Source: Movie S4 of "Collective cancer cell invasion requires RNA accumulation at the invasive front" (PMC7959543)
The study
The authors embed multicellular spheroids of MDA-MB-231 human breast cancer cells in 3D Matrigel and study collective invasion, where certain RNAs lie in the invading cells, and what part the cytoskeleton and extracellular matrix play.

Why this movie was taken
To follow live spheroids after adding an antibody that blocks integrin-β1, part of a laminin receptor, and so help choose an exposure time for later experiments. A separate movie shows control antibody. Cells express Citrine-CAAX, a membrane-targeted fluorescent protein, shown in white. Spheroids were embedded in regular serum for about 4 h and kept in low serum for about 8 h before the antibody was added. The two side-by-side panels appear to be two spheroids given the same treatment; they are not labelled separately. Frames are maximum projections of confocal Z-stacks, 15 min apart. The clock (hours:minutes) runs from 00:45 to 19:00; imaging began about 45 min after antibody addition. Scale bars 50 µm.

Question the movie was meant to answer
Does the shape of the spheroids and their protrusions change over time with the integrin-blocking antibody present, and if so, how and when?

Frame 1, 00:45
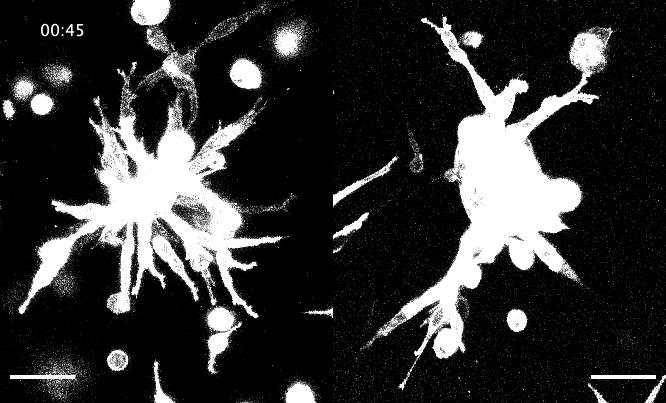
These MDA-MB-231 breast cancer cells are invading Matrigel, a laminin-rich basement-membrane gel, from multicellular clusters. Citrine-CAAX marks their membranes, so it outlines cell shape but does not show integrin, actin or matrix directly. In such cells, actin polymerisation generally pushes the front forward, while integrins containing the β1 subunit bind laminin and couple it through adaptor proteins to actin. That grip lets actomyosin tension pull the cell body and its followers along and keeps long protrusions anchored. β1 also signals: in other work, laminin acting through integrin β1 supports long, microtubule-rich protrusions in MDA-MB-231 cells [PMC4741718]. The blocking antibody tests whether the invasive shape needs β1 continuously; if it does, protrusions should shorten and cells round up.

About 45 minutes into treatment, both spheroids are still strongly invasive. One radiates many slender processes, several forked at the tip, probably as branches explore the gel. The other sends out fewer, thicker strands, some with rounded cells along them, suggesting that several cells share a track. Most of this architecture was presumably built during the roughly 8 hours in low serum, because serum withdrawal induces invasion strands in this system within hours [PMC10411857]. Its persistence shows that adhesion has not collapsed everywhere, although partial retraction before imaging cannot be excluded. Round single cells nearby may be weakly adherent, dividing or dying; similar ones lie beside control-antibody spheroids at the same time, so they need not reflect the blockade. The saturated cores hide cell boundaries.

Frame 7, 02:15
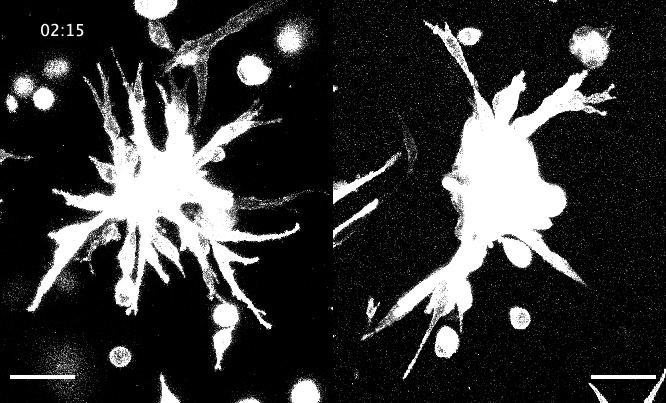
Both spheroids remain invasive and are still remodelling their fronts more than two hours into treatment, so the antibody has not yet stopped protrusion. In the many-stranded spheroid, upper strands draw out into longer, finely forked tips, and a lateral process gains roughly 15 µm. A small curved process also grows from the lower flank, while a spindle-shaped cell nearby shortens. In the other spheroid, one upper strand thickens as its tip advances and splays into several fingers, probably actin-driven branches probing the gel as membrane or cell body follows.

This mix of extension and local retraction looks like ordinary turnover rather than general loss of grip. Antibody may still be penetrating the gel, integrins already bound to laminin may resist blocking, or other laminin receptors may suffice; the movie cannot distinguish these. A rounded cell beside the lower strand now stands apart from it. It may have detached, or may only have overlapped the strand in projection, so its earlier position is weak evidence of a shared track.

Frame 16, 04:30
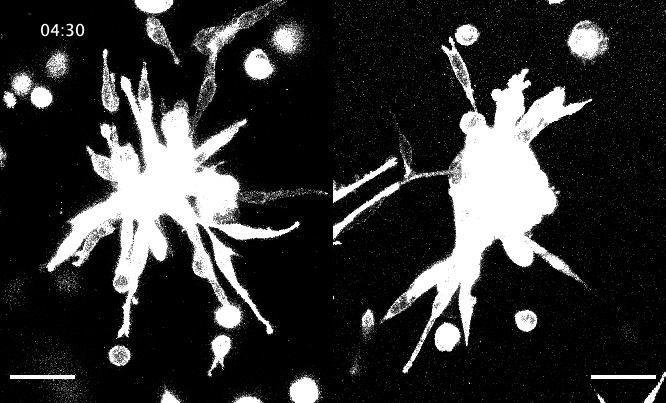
The balance is shifting from extension toward retraction and simplification, though invasion has not collapsed. In the many-stranded spheroid, a lower strand draws back roughly 35 µm, a short lateral process withdraws, and forked tips become single and blunt. In the other, the splayed fingers disappear and two long strands shorten. Weaker β1 function would let actomyosin tension pull anchored fronts inward. Single retractions could be ordinary turnover, but over the same period the two control-antibody spheroids keep or lengthen their strands overall.

Links within strands are also thinning. One leading cell keeps its front nearly in place while its rear neck narrows until it is barely traceable, leaving a rounded stump on the core side. In the other spheroid, a leader remains joined by a narrow neck to a rounded cell at the strand base. Followers are probably losing traction or cohesion while some leaders still hold.

Protrusive activity continues: one lower strand lengthens, and a new thin flank process extends to neighbouring elongated cells, touching them at least in projection. The response is therefore local and partial.

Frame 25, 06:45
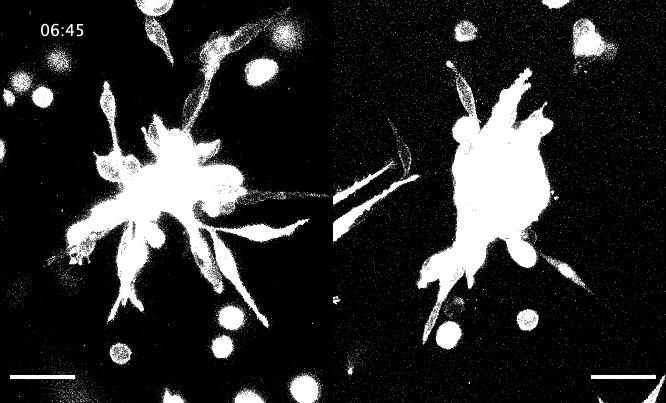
Retraction now dominates in both spheroids, as expected if more integrin-β1 function is failing while actomyosin still pulls. In the many-stranded spheroid, the upper strands collapse to short stubs, and the thick lower flank strand withdraws its tip roughly 20 µm and becomes blunt and ragged, perhaps peeling from its last attachments. In the other, most of the lower fan shortens and one upper strand contracts into a rounded lobe. Control-antibody spheroids keep long strands over the same hours, so time in low serum alone does not account for this.

The upper leader stays joined to its base by a thin tether that fades and reappears. It holds its ground until about 05:45, slips only about 10 µm by 06:30, then jumps a further 20 µm inward by 06:45, suggesting its front anchorage gave way under tension. In contrast, the other spheroid's side bridge to neighbouring cells thickens, then thins and breaks near 06:15.

An isolated spindle cell below also loses its forked front and rounds up. A few processes hold or even lengthen, so the loss remains uneven.

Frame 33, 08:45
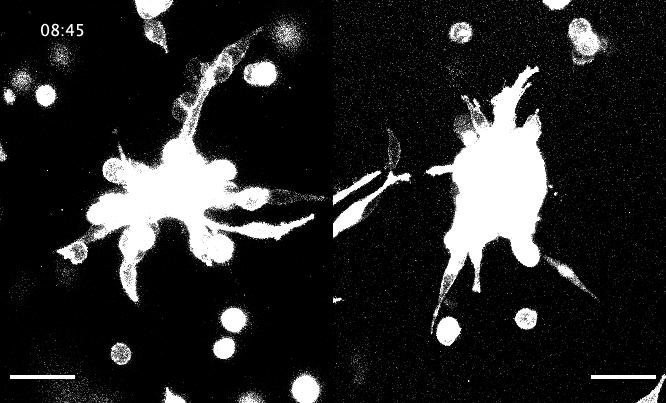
Retraction is now coming in abrupt, cell-by-cell releases. In the many-stranded spheroid, the upper leader that had been sliding inward collapses onto the core between 07:15 and 07:45, leaving a thread. The longest lower process narrows at its tip from about 07:45; by 08:30 its cell is a ball against the core, trailing a fine tether that has faded by 08:45. These threads look like retraction fibres, membrane left on the last attachments as actomyosin pulls the body back, which fits patchy rather than simultaneous loss of grip. At the lower flank, the strand draws back into a lobe while its rounding leader stays outside on a faint link.

Not all rounding means lost adhesion, because cells entering mitosis also round up and can leave retraction fibres. A cell beside the long upper strand rounds by 08:00, then appears as two adjoining cells by 08:30, probably a division.

Outward movement also persists. A cell body moves out along a lateral process, and the other spheroid, while its upper left-hand leader shortens, extends a new flank protrusion by 08:30. Some cells therefore still have traction, through unblocked β1 or other receptors.

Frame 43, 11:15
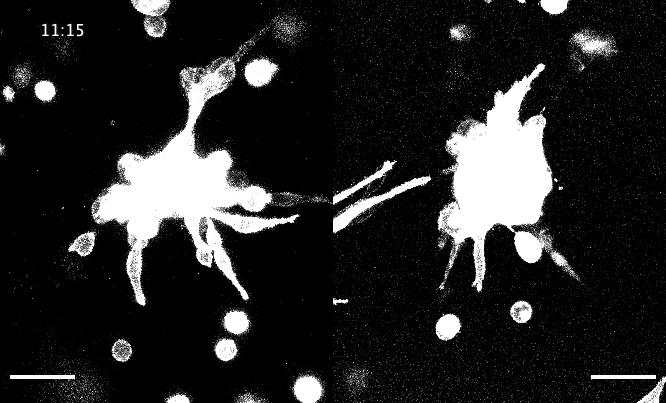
Rounding proves reversible in at least one place, so the antibody is not driving a uniform collapse. Beside the many-stranded spheroid's core, the rounded cell left by the retracted lower process stays compact until about 10:15, becomes a spindle by 10:30, and by 11:15 its tip reaches roughly 35 µm beyond where the ball had sat. It must have regained traction through unblocked β1 or other receptors. It and its follower were two cells before the rounding and remain two as it re-extends, which argues against division as the reason for the rounding, although the saturated signal could hide a daughter.

Elsewhere, connections keep failing. The lower-flank leader's link thins from about 10:30 and is gone by 11:15, leaving it shortened and apparently detached. In the long upper strand, cells bunch distally as its neck thins, while the core is drawn into a cone, suggesting tension between a still-anchored front and the core.

The other spheroid's flank protrusion meets the neighbouring cells near 09:15, but this bridge is gone by 10:15. One lower process shortens about 35 µm, while the adjacent short one holds and thickens.

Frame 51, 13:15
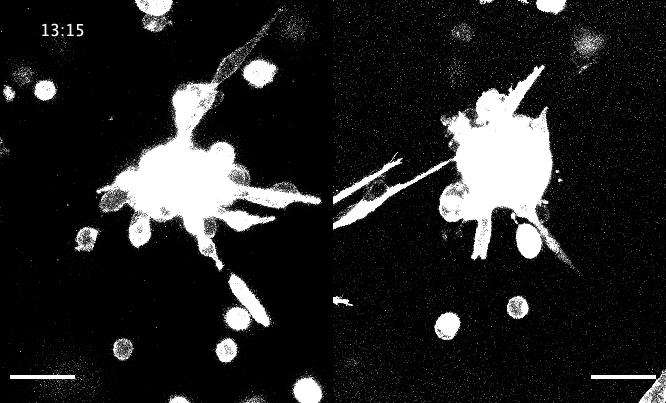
Losing a neighbour and losing the matrix now look like partly separate failures. In the many-stranded spheroid, one lower leader advances its tip roughly 25 µm, narrows behind by 12:30 and appears parted from its follower by 13:00, staying an elongated spindle. It evidently keeps traction, and faint points across the gap suggest a stretched tether, so tension from its own advance probably strained the link. The highest leader likewise moves out on a thinning link while the cells behind it compact toward the core. By contrast, another lower process retracts about 40 µm, mostly by 12:00, and rounds, as expected if its front lost grip. A lateral rounded cell re-elongates, again showing recovery, while the process next to it shortens about 20 µm.

The detached lower-flank leader still makes contact: it re-extends a tail and appears to touch the spheroid around 12:00, then separates again by about 12:45 and rounds.

The other spheroid grows more compact as one lower process vanishes and another shortens about 25 µm, leaving a blunt end; its upper strand thins to a spike whose tip holds. A neighbouring elongated cell extends inward and re-forms the side bridge by 11:30, which persists.

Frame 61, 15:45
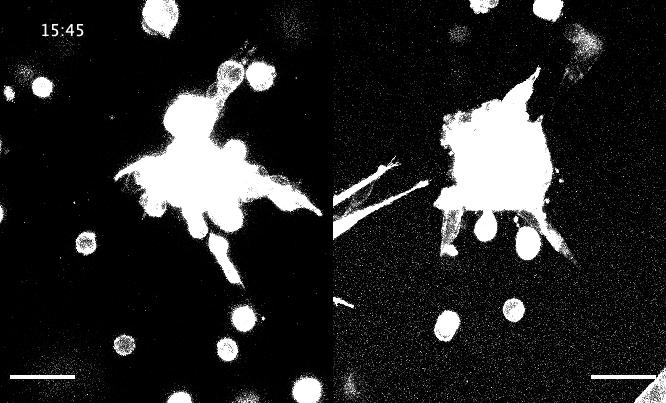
Even leaders that had kept their grip now let go. In the many-stranded spheroid, the front process of the highest leader slips back only slightly until 15:15, then within 15 minutes withdraws roughly 35 µm into its cell body, which rounds close to where it already lay. Faint fragments remain along the lost process, probably torn retraction fibres. A control-antibody spheroid leaves a similar dotted trail when its longest strand withdraws after about 12:00, so such fibres mark retraction itself; that control spheroid then grows a new forked front, whereas this leader has not. Cells behind the leader compact as their neck thickens. A short lateral process also rounds by about 15:00, yet the longer one beside it keeps its tip.

The lower leader's rear touches its follower again by 13:45, so that link was stretched rather than finally lost. After 15:00 its front withdraws roughly 30 µm toward the core, probably as front anchorage fails under actomyosin tension.

In the other spheroid, the side bridge breaks around 14:00, and a lower process shrinks to a teardrop by 14:45 and a ball by 15:15. But a new process grows where a rounded flank cell had sat, reaching about 45 µm by 15:00 before losing about 10 µm. Cells can therefore still build traction, probably through residual β1 or other receptors.

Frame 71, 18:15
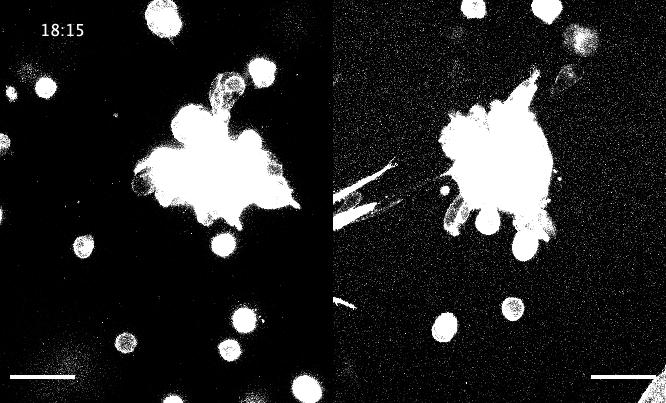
Both spheroids are losing their last long processes and settling into compact bodies, the shape expected when most front anchorage has failed and actomyosin contraction is no longer resisted. In the many-stranded spheroid, the lower leader withdraws its front steadily, leaves a fine tail at 17:00, and by 17:30 is a ball near where its rear had been. It stays round and apparently separate, so this time neither front grip nor contact with the follower is restored. The lateral process beside the core shortens nearly 20 µm into a broad wedge as its cells merge with the core. The upper leader stretches again around 16:00, then compacts, so its recovery is brief.

In the other spheroid, the recently built lower process shortens gradually to a stub by 18:15, showing that new traction did not last. The neighbouring elongated cell re-forms the side bridge by 16:15, but the contact thins to a thread from about 17:15, and by 18:00 the cell's front has drawn back, leaving a faint dotted line, probably a stretched tether. The upper spike keeps its tip, so residual anchorage remains.

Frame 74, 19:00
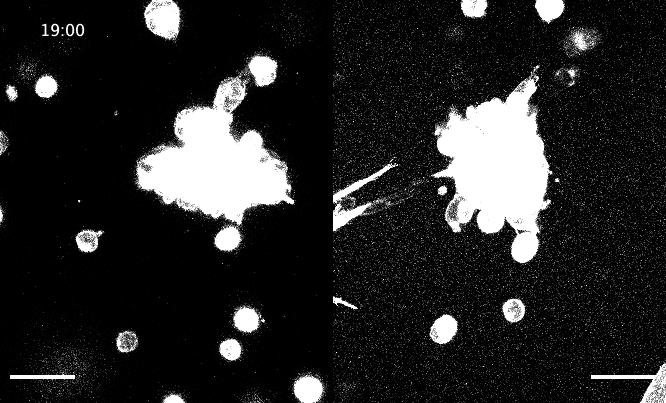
The spheroids end compact but not inert: contraction smooths their edges while a few contacts may still hold. In the many-stranded spheroid, a rounded flank cell merges into the core by 19:00, small points along its lower edge flatten, and its lateral tip draws in about 5 µm. In the other, the ragged cell beside the large lower rounded cell withdraws. The cores stay together, so cell-cell cohesion probably outlasts much of the matrix grip; invasion strands of these cells are known to depend on E-cadherin [PMC10411857].

The upper spike thins to a few points but keeps its position. At the side, the neighbouring cell sends a faint process back toward the core, which puts out a short spike to face it; whether the two join cannot be resolved. The rounded lower-flank leader, apart from the spheroid since about 12:45, also sends out a short process, showing that protrusive machinery still works.

Over the movie, protrusions are lost gradually and unevenly: retraction dominates by about 06:45, and most long processes are gone by 17:30. The area in protrusions falls by roughly 85–95% in the many-stranded spheroid and 70–85% in the other. In the control-antibody movie it changes little in one spheroid and rises by about half or more in the other. Low serum, drift and repeated imaging are therefore unlikely to explain the collapse, and invasive shape seems to need sustained β1 function, whether for grip or for signalling.

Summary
MDA-MB-231 cells invade laminin-rich gel by pushing out actin-driven fronts. In general, β1-containing integrins grip the matrix so that actomyosin can pull bodies and followers along, and their signalling also supports long protrusions [PMC4741718]. The movie shows only membrane, so loss of grip is inferred from shape.

At 00:45 both spheroids radiate long, often forked processes, and at 02:15 they are still extending and branching. By 04:30 tips are blunter and several strands shorter, although new processes still appear. Retraction dominates by 06:45, then proceeds as separate, sometimes abrupt releases: a leader rounds against the core by 08:30, the highest leader of the many-stranded spheroid loses its front process between 15:15 and 15:30, and a lower one rounds by 17:30. Some cells re-elongate or rebuild processes between 10:30 and 15:00, but most of these gains are lost. By 19:00 both spheroids are compact, with a few short points, one upper spike and a faint process from a neighbouring cell near one flank. This fits contraction outlasting uneven, failing adhesion, while cohesion keeps most core cells together.

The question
Yes, shape changes: both spheroids go from branched and invasive to compact and mostly rounded, losing roughly 85–95% and 70–85% of their protrusion area. The change is gradual and uneven. Protrusion is little impaired at 02:15, simplification is visible at 04:30, retraction prevails by 06:45, several long processes remain at 11:15, fewer at 15:45, and almost none at 19:00. The frames at 00:45, 04:30, 11:15 and 19:00 show this best.

The separate control-antibody movie, on the same clock, makes the causal reading much stronger: one control spheroid keeps its protrusions and the other expands them to 19:00. With two spheroids per condition, no view of the first 45 minutes and no readout of integrin blockade, it remains unclear whether lost grip or lost β1 signalling comes first. Exposures of only a few hours would catch spheroids partway through the change, with many protrusions still present.

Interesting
First, the control spheroids retract too, but they replace what they lose. One draws back its longest strand from about 12:00, leaving a dotted trail, and has a new forked front by about 16:00. Blocking β1 may therefore act as much by preventing lasting regrowth as by triggering release. The contrast is clear, but the number of spheroids is small. Counting births, lifetimes and losses of protrusions in many treated and control spheroids would test it.

Second, some rounded cells re-elongate, as beside the many-stranded core between 10:15 and 11:15. They may regain traction through unblocked β1 or other laminin receptors such as α6β4 or dystroglycan [PMC12026610]; respreading after mitosis is less likely there, since no extra cell appears. The shape change is clear; the cause is uncertain. Imaging a nuclear marker with an active-β1 probe, and adding α6β4 or dystroglycan inhibition, would separate these.

Third, leaders sometimes part from followers while their own fronts hold, as in the many-stranded spheroid around 13:00. Junctions and matrix grip may fail separately. Confidence is only moderate, since contact later returned and faint tethers escape detection. Mosaic membrane labels, an E-cadherin marker and laser cutting of necks, with and without myosin inhibition, would test it.

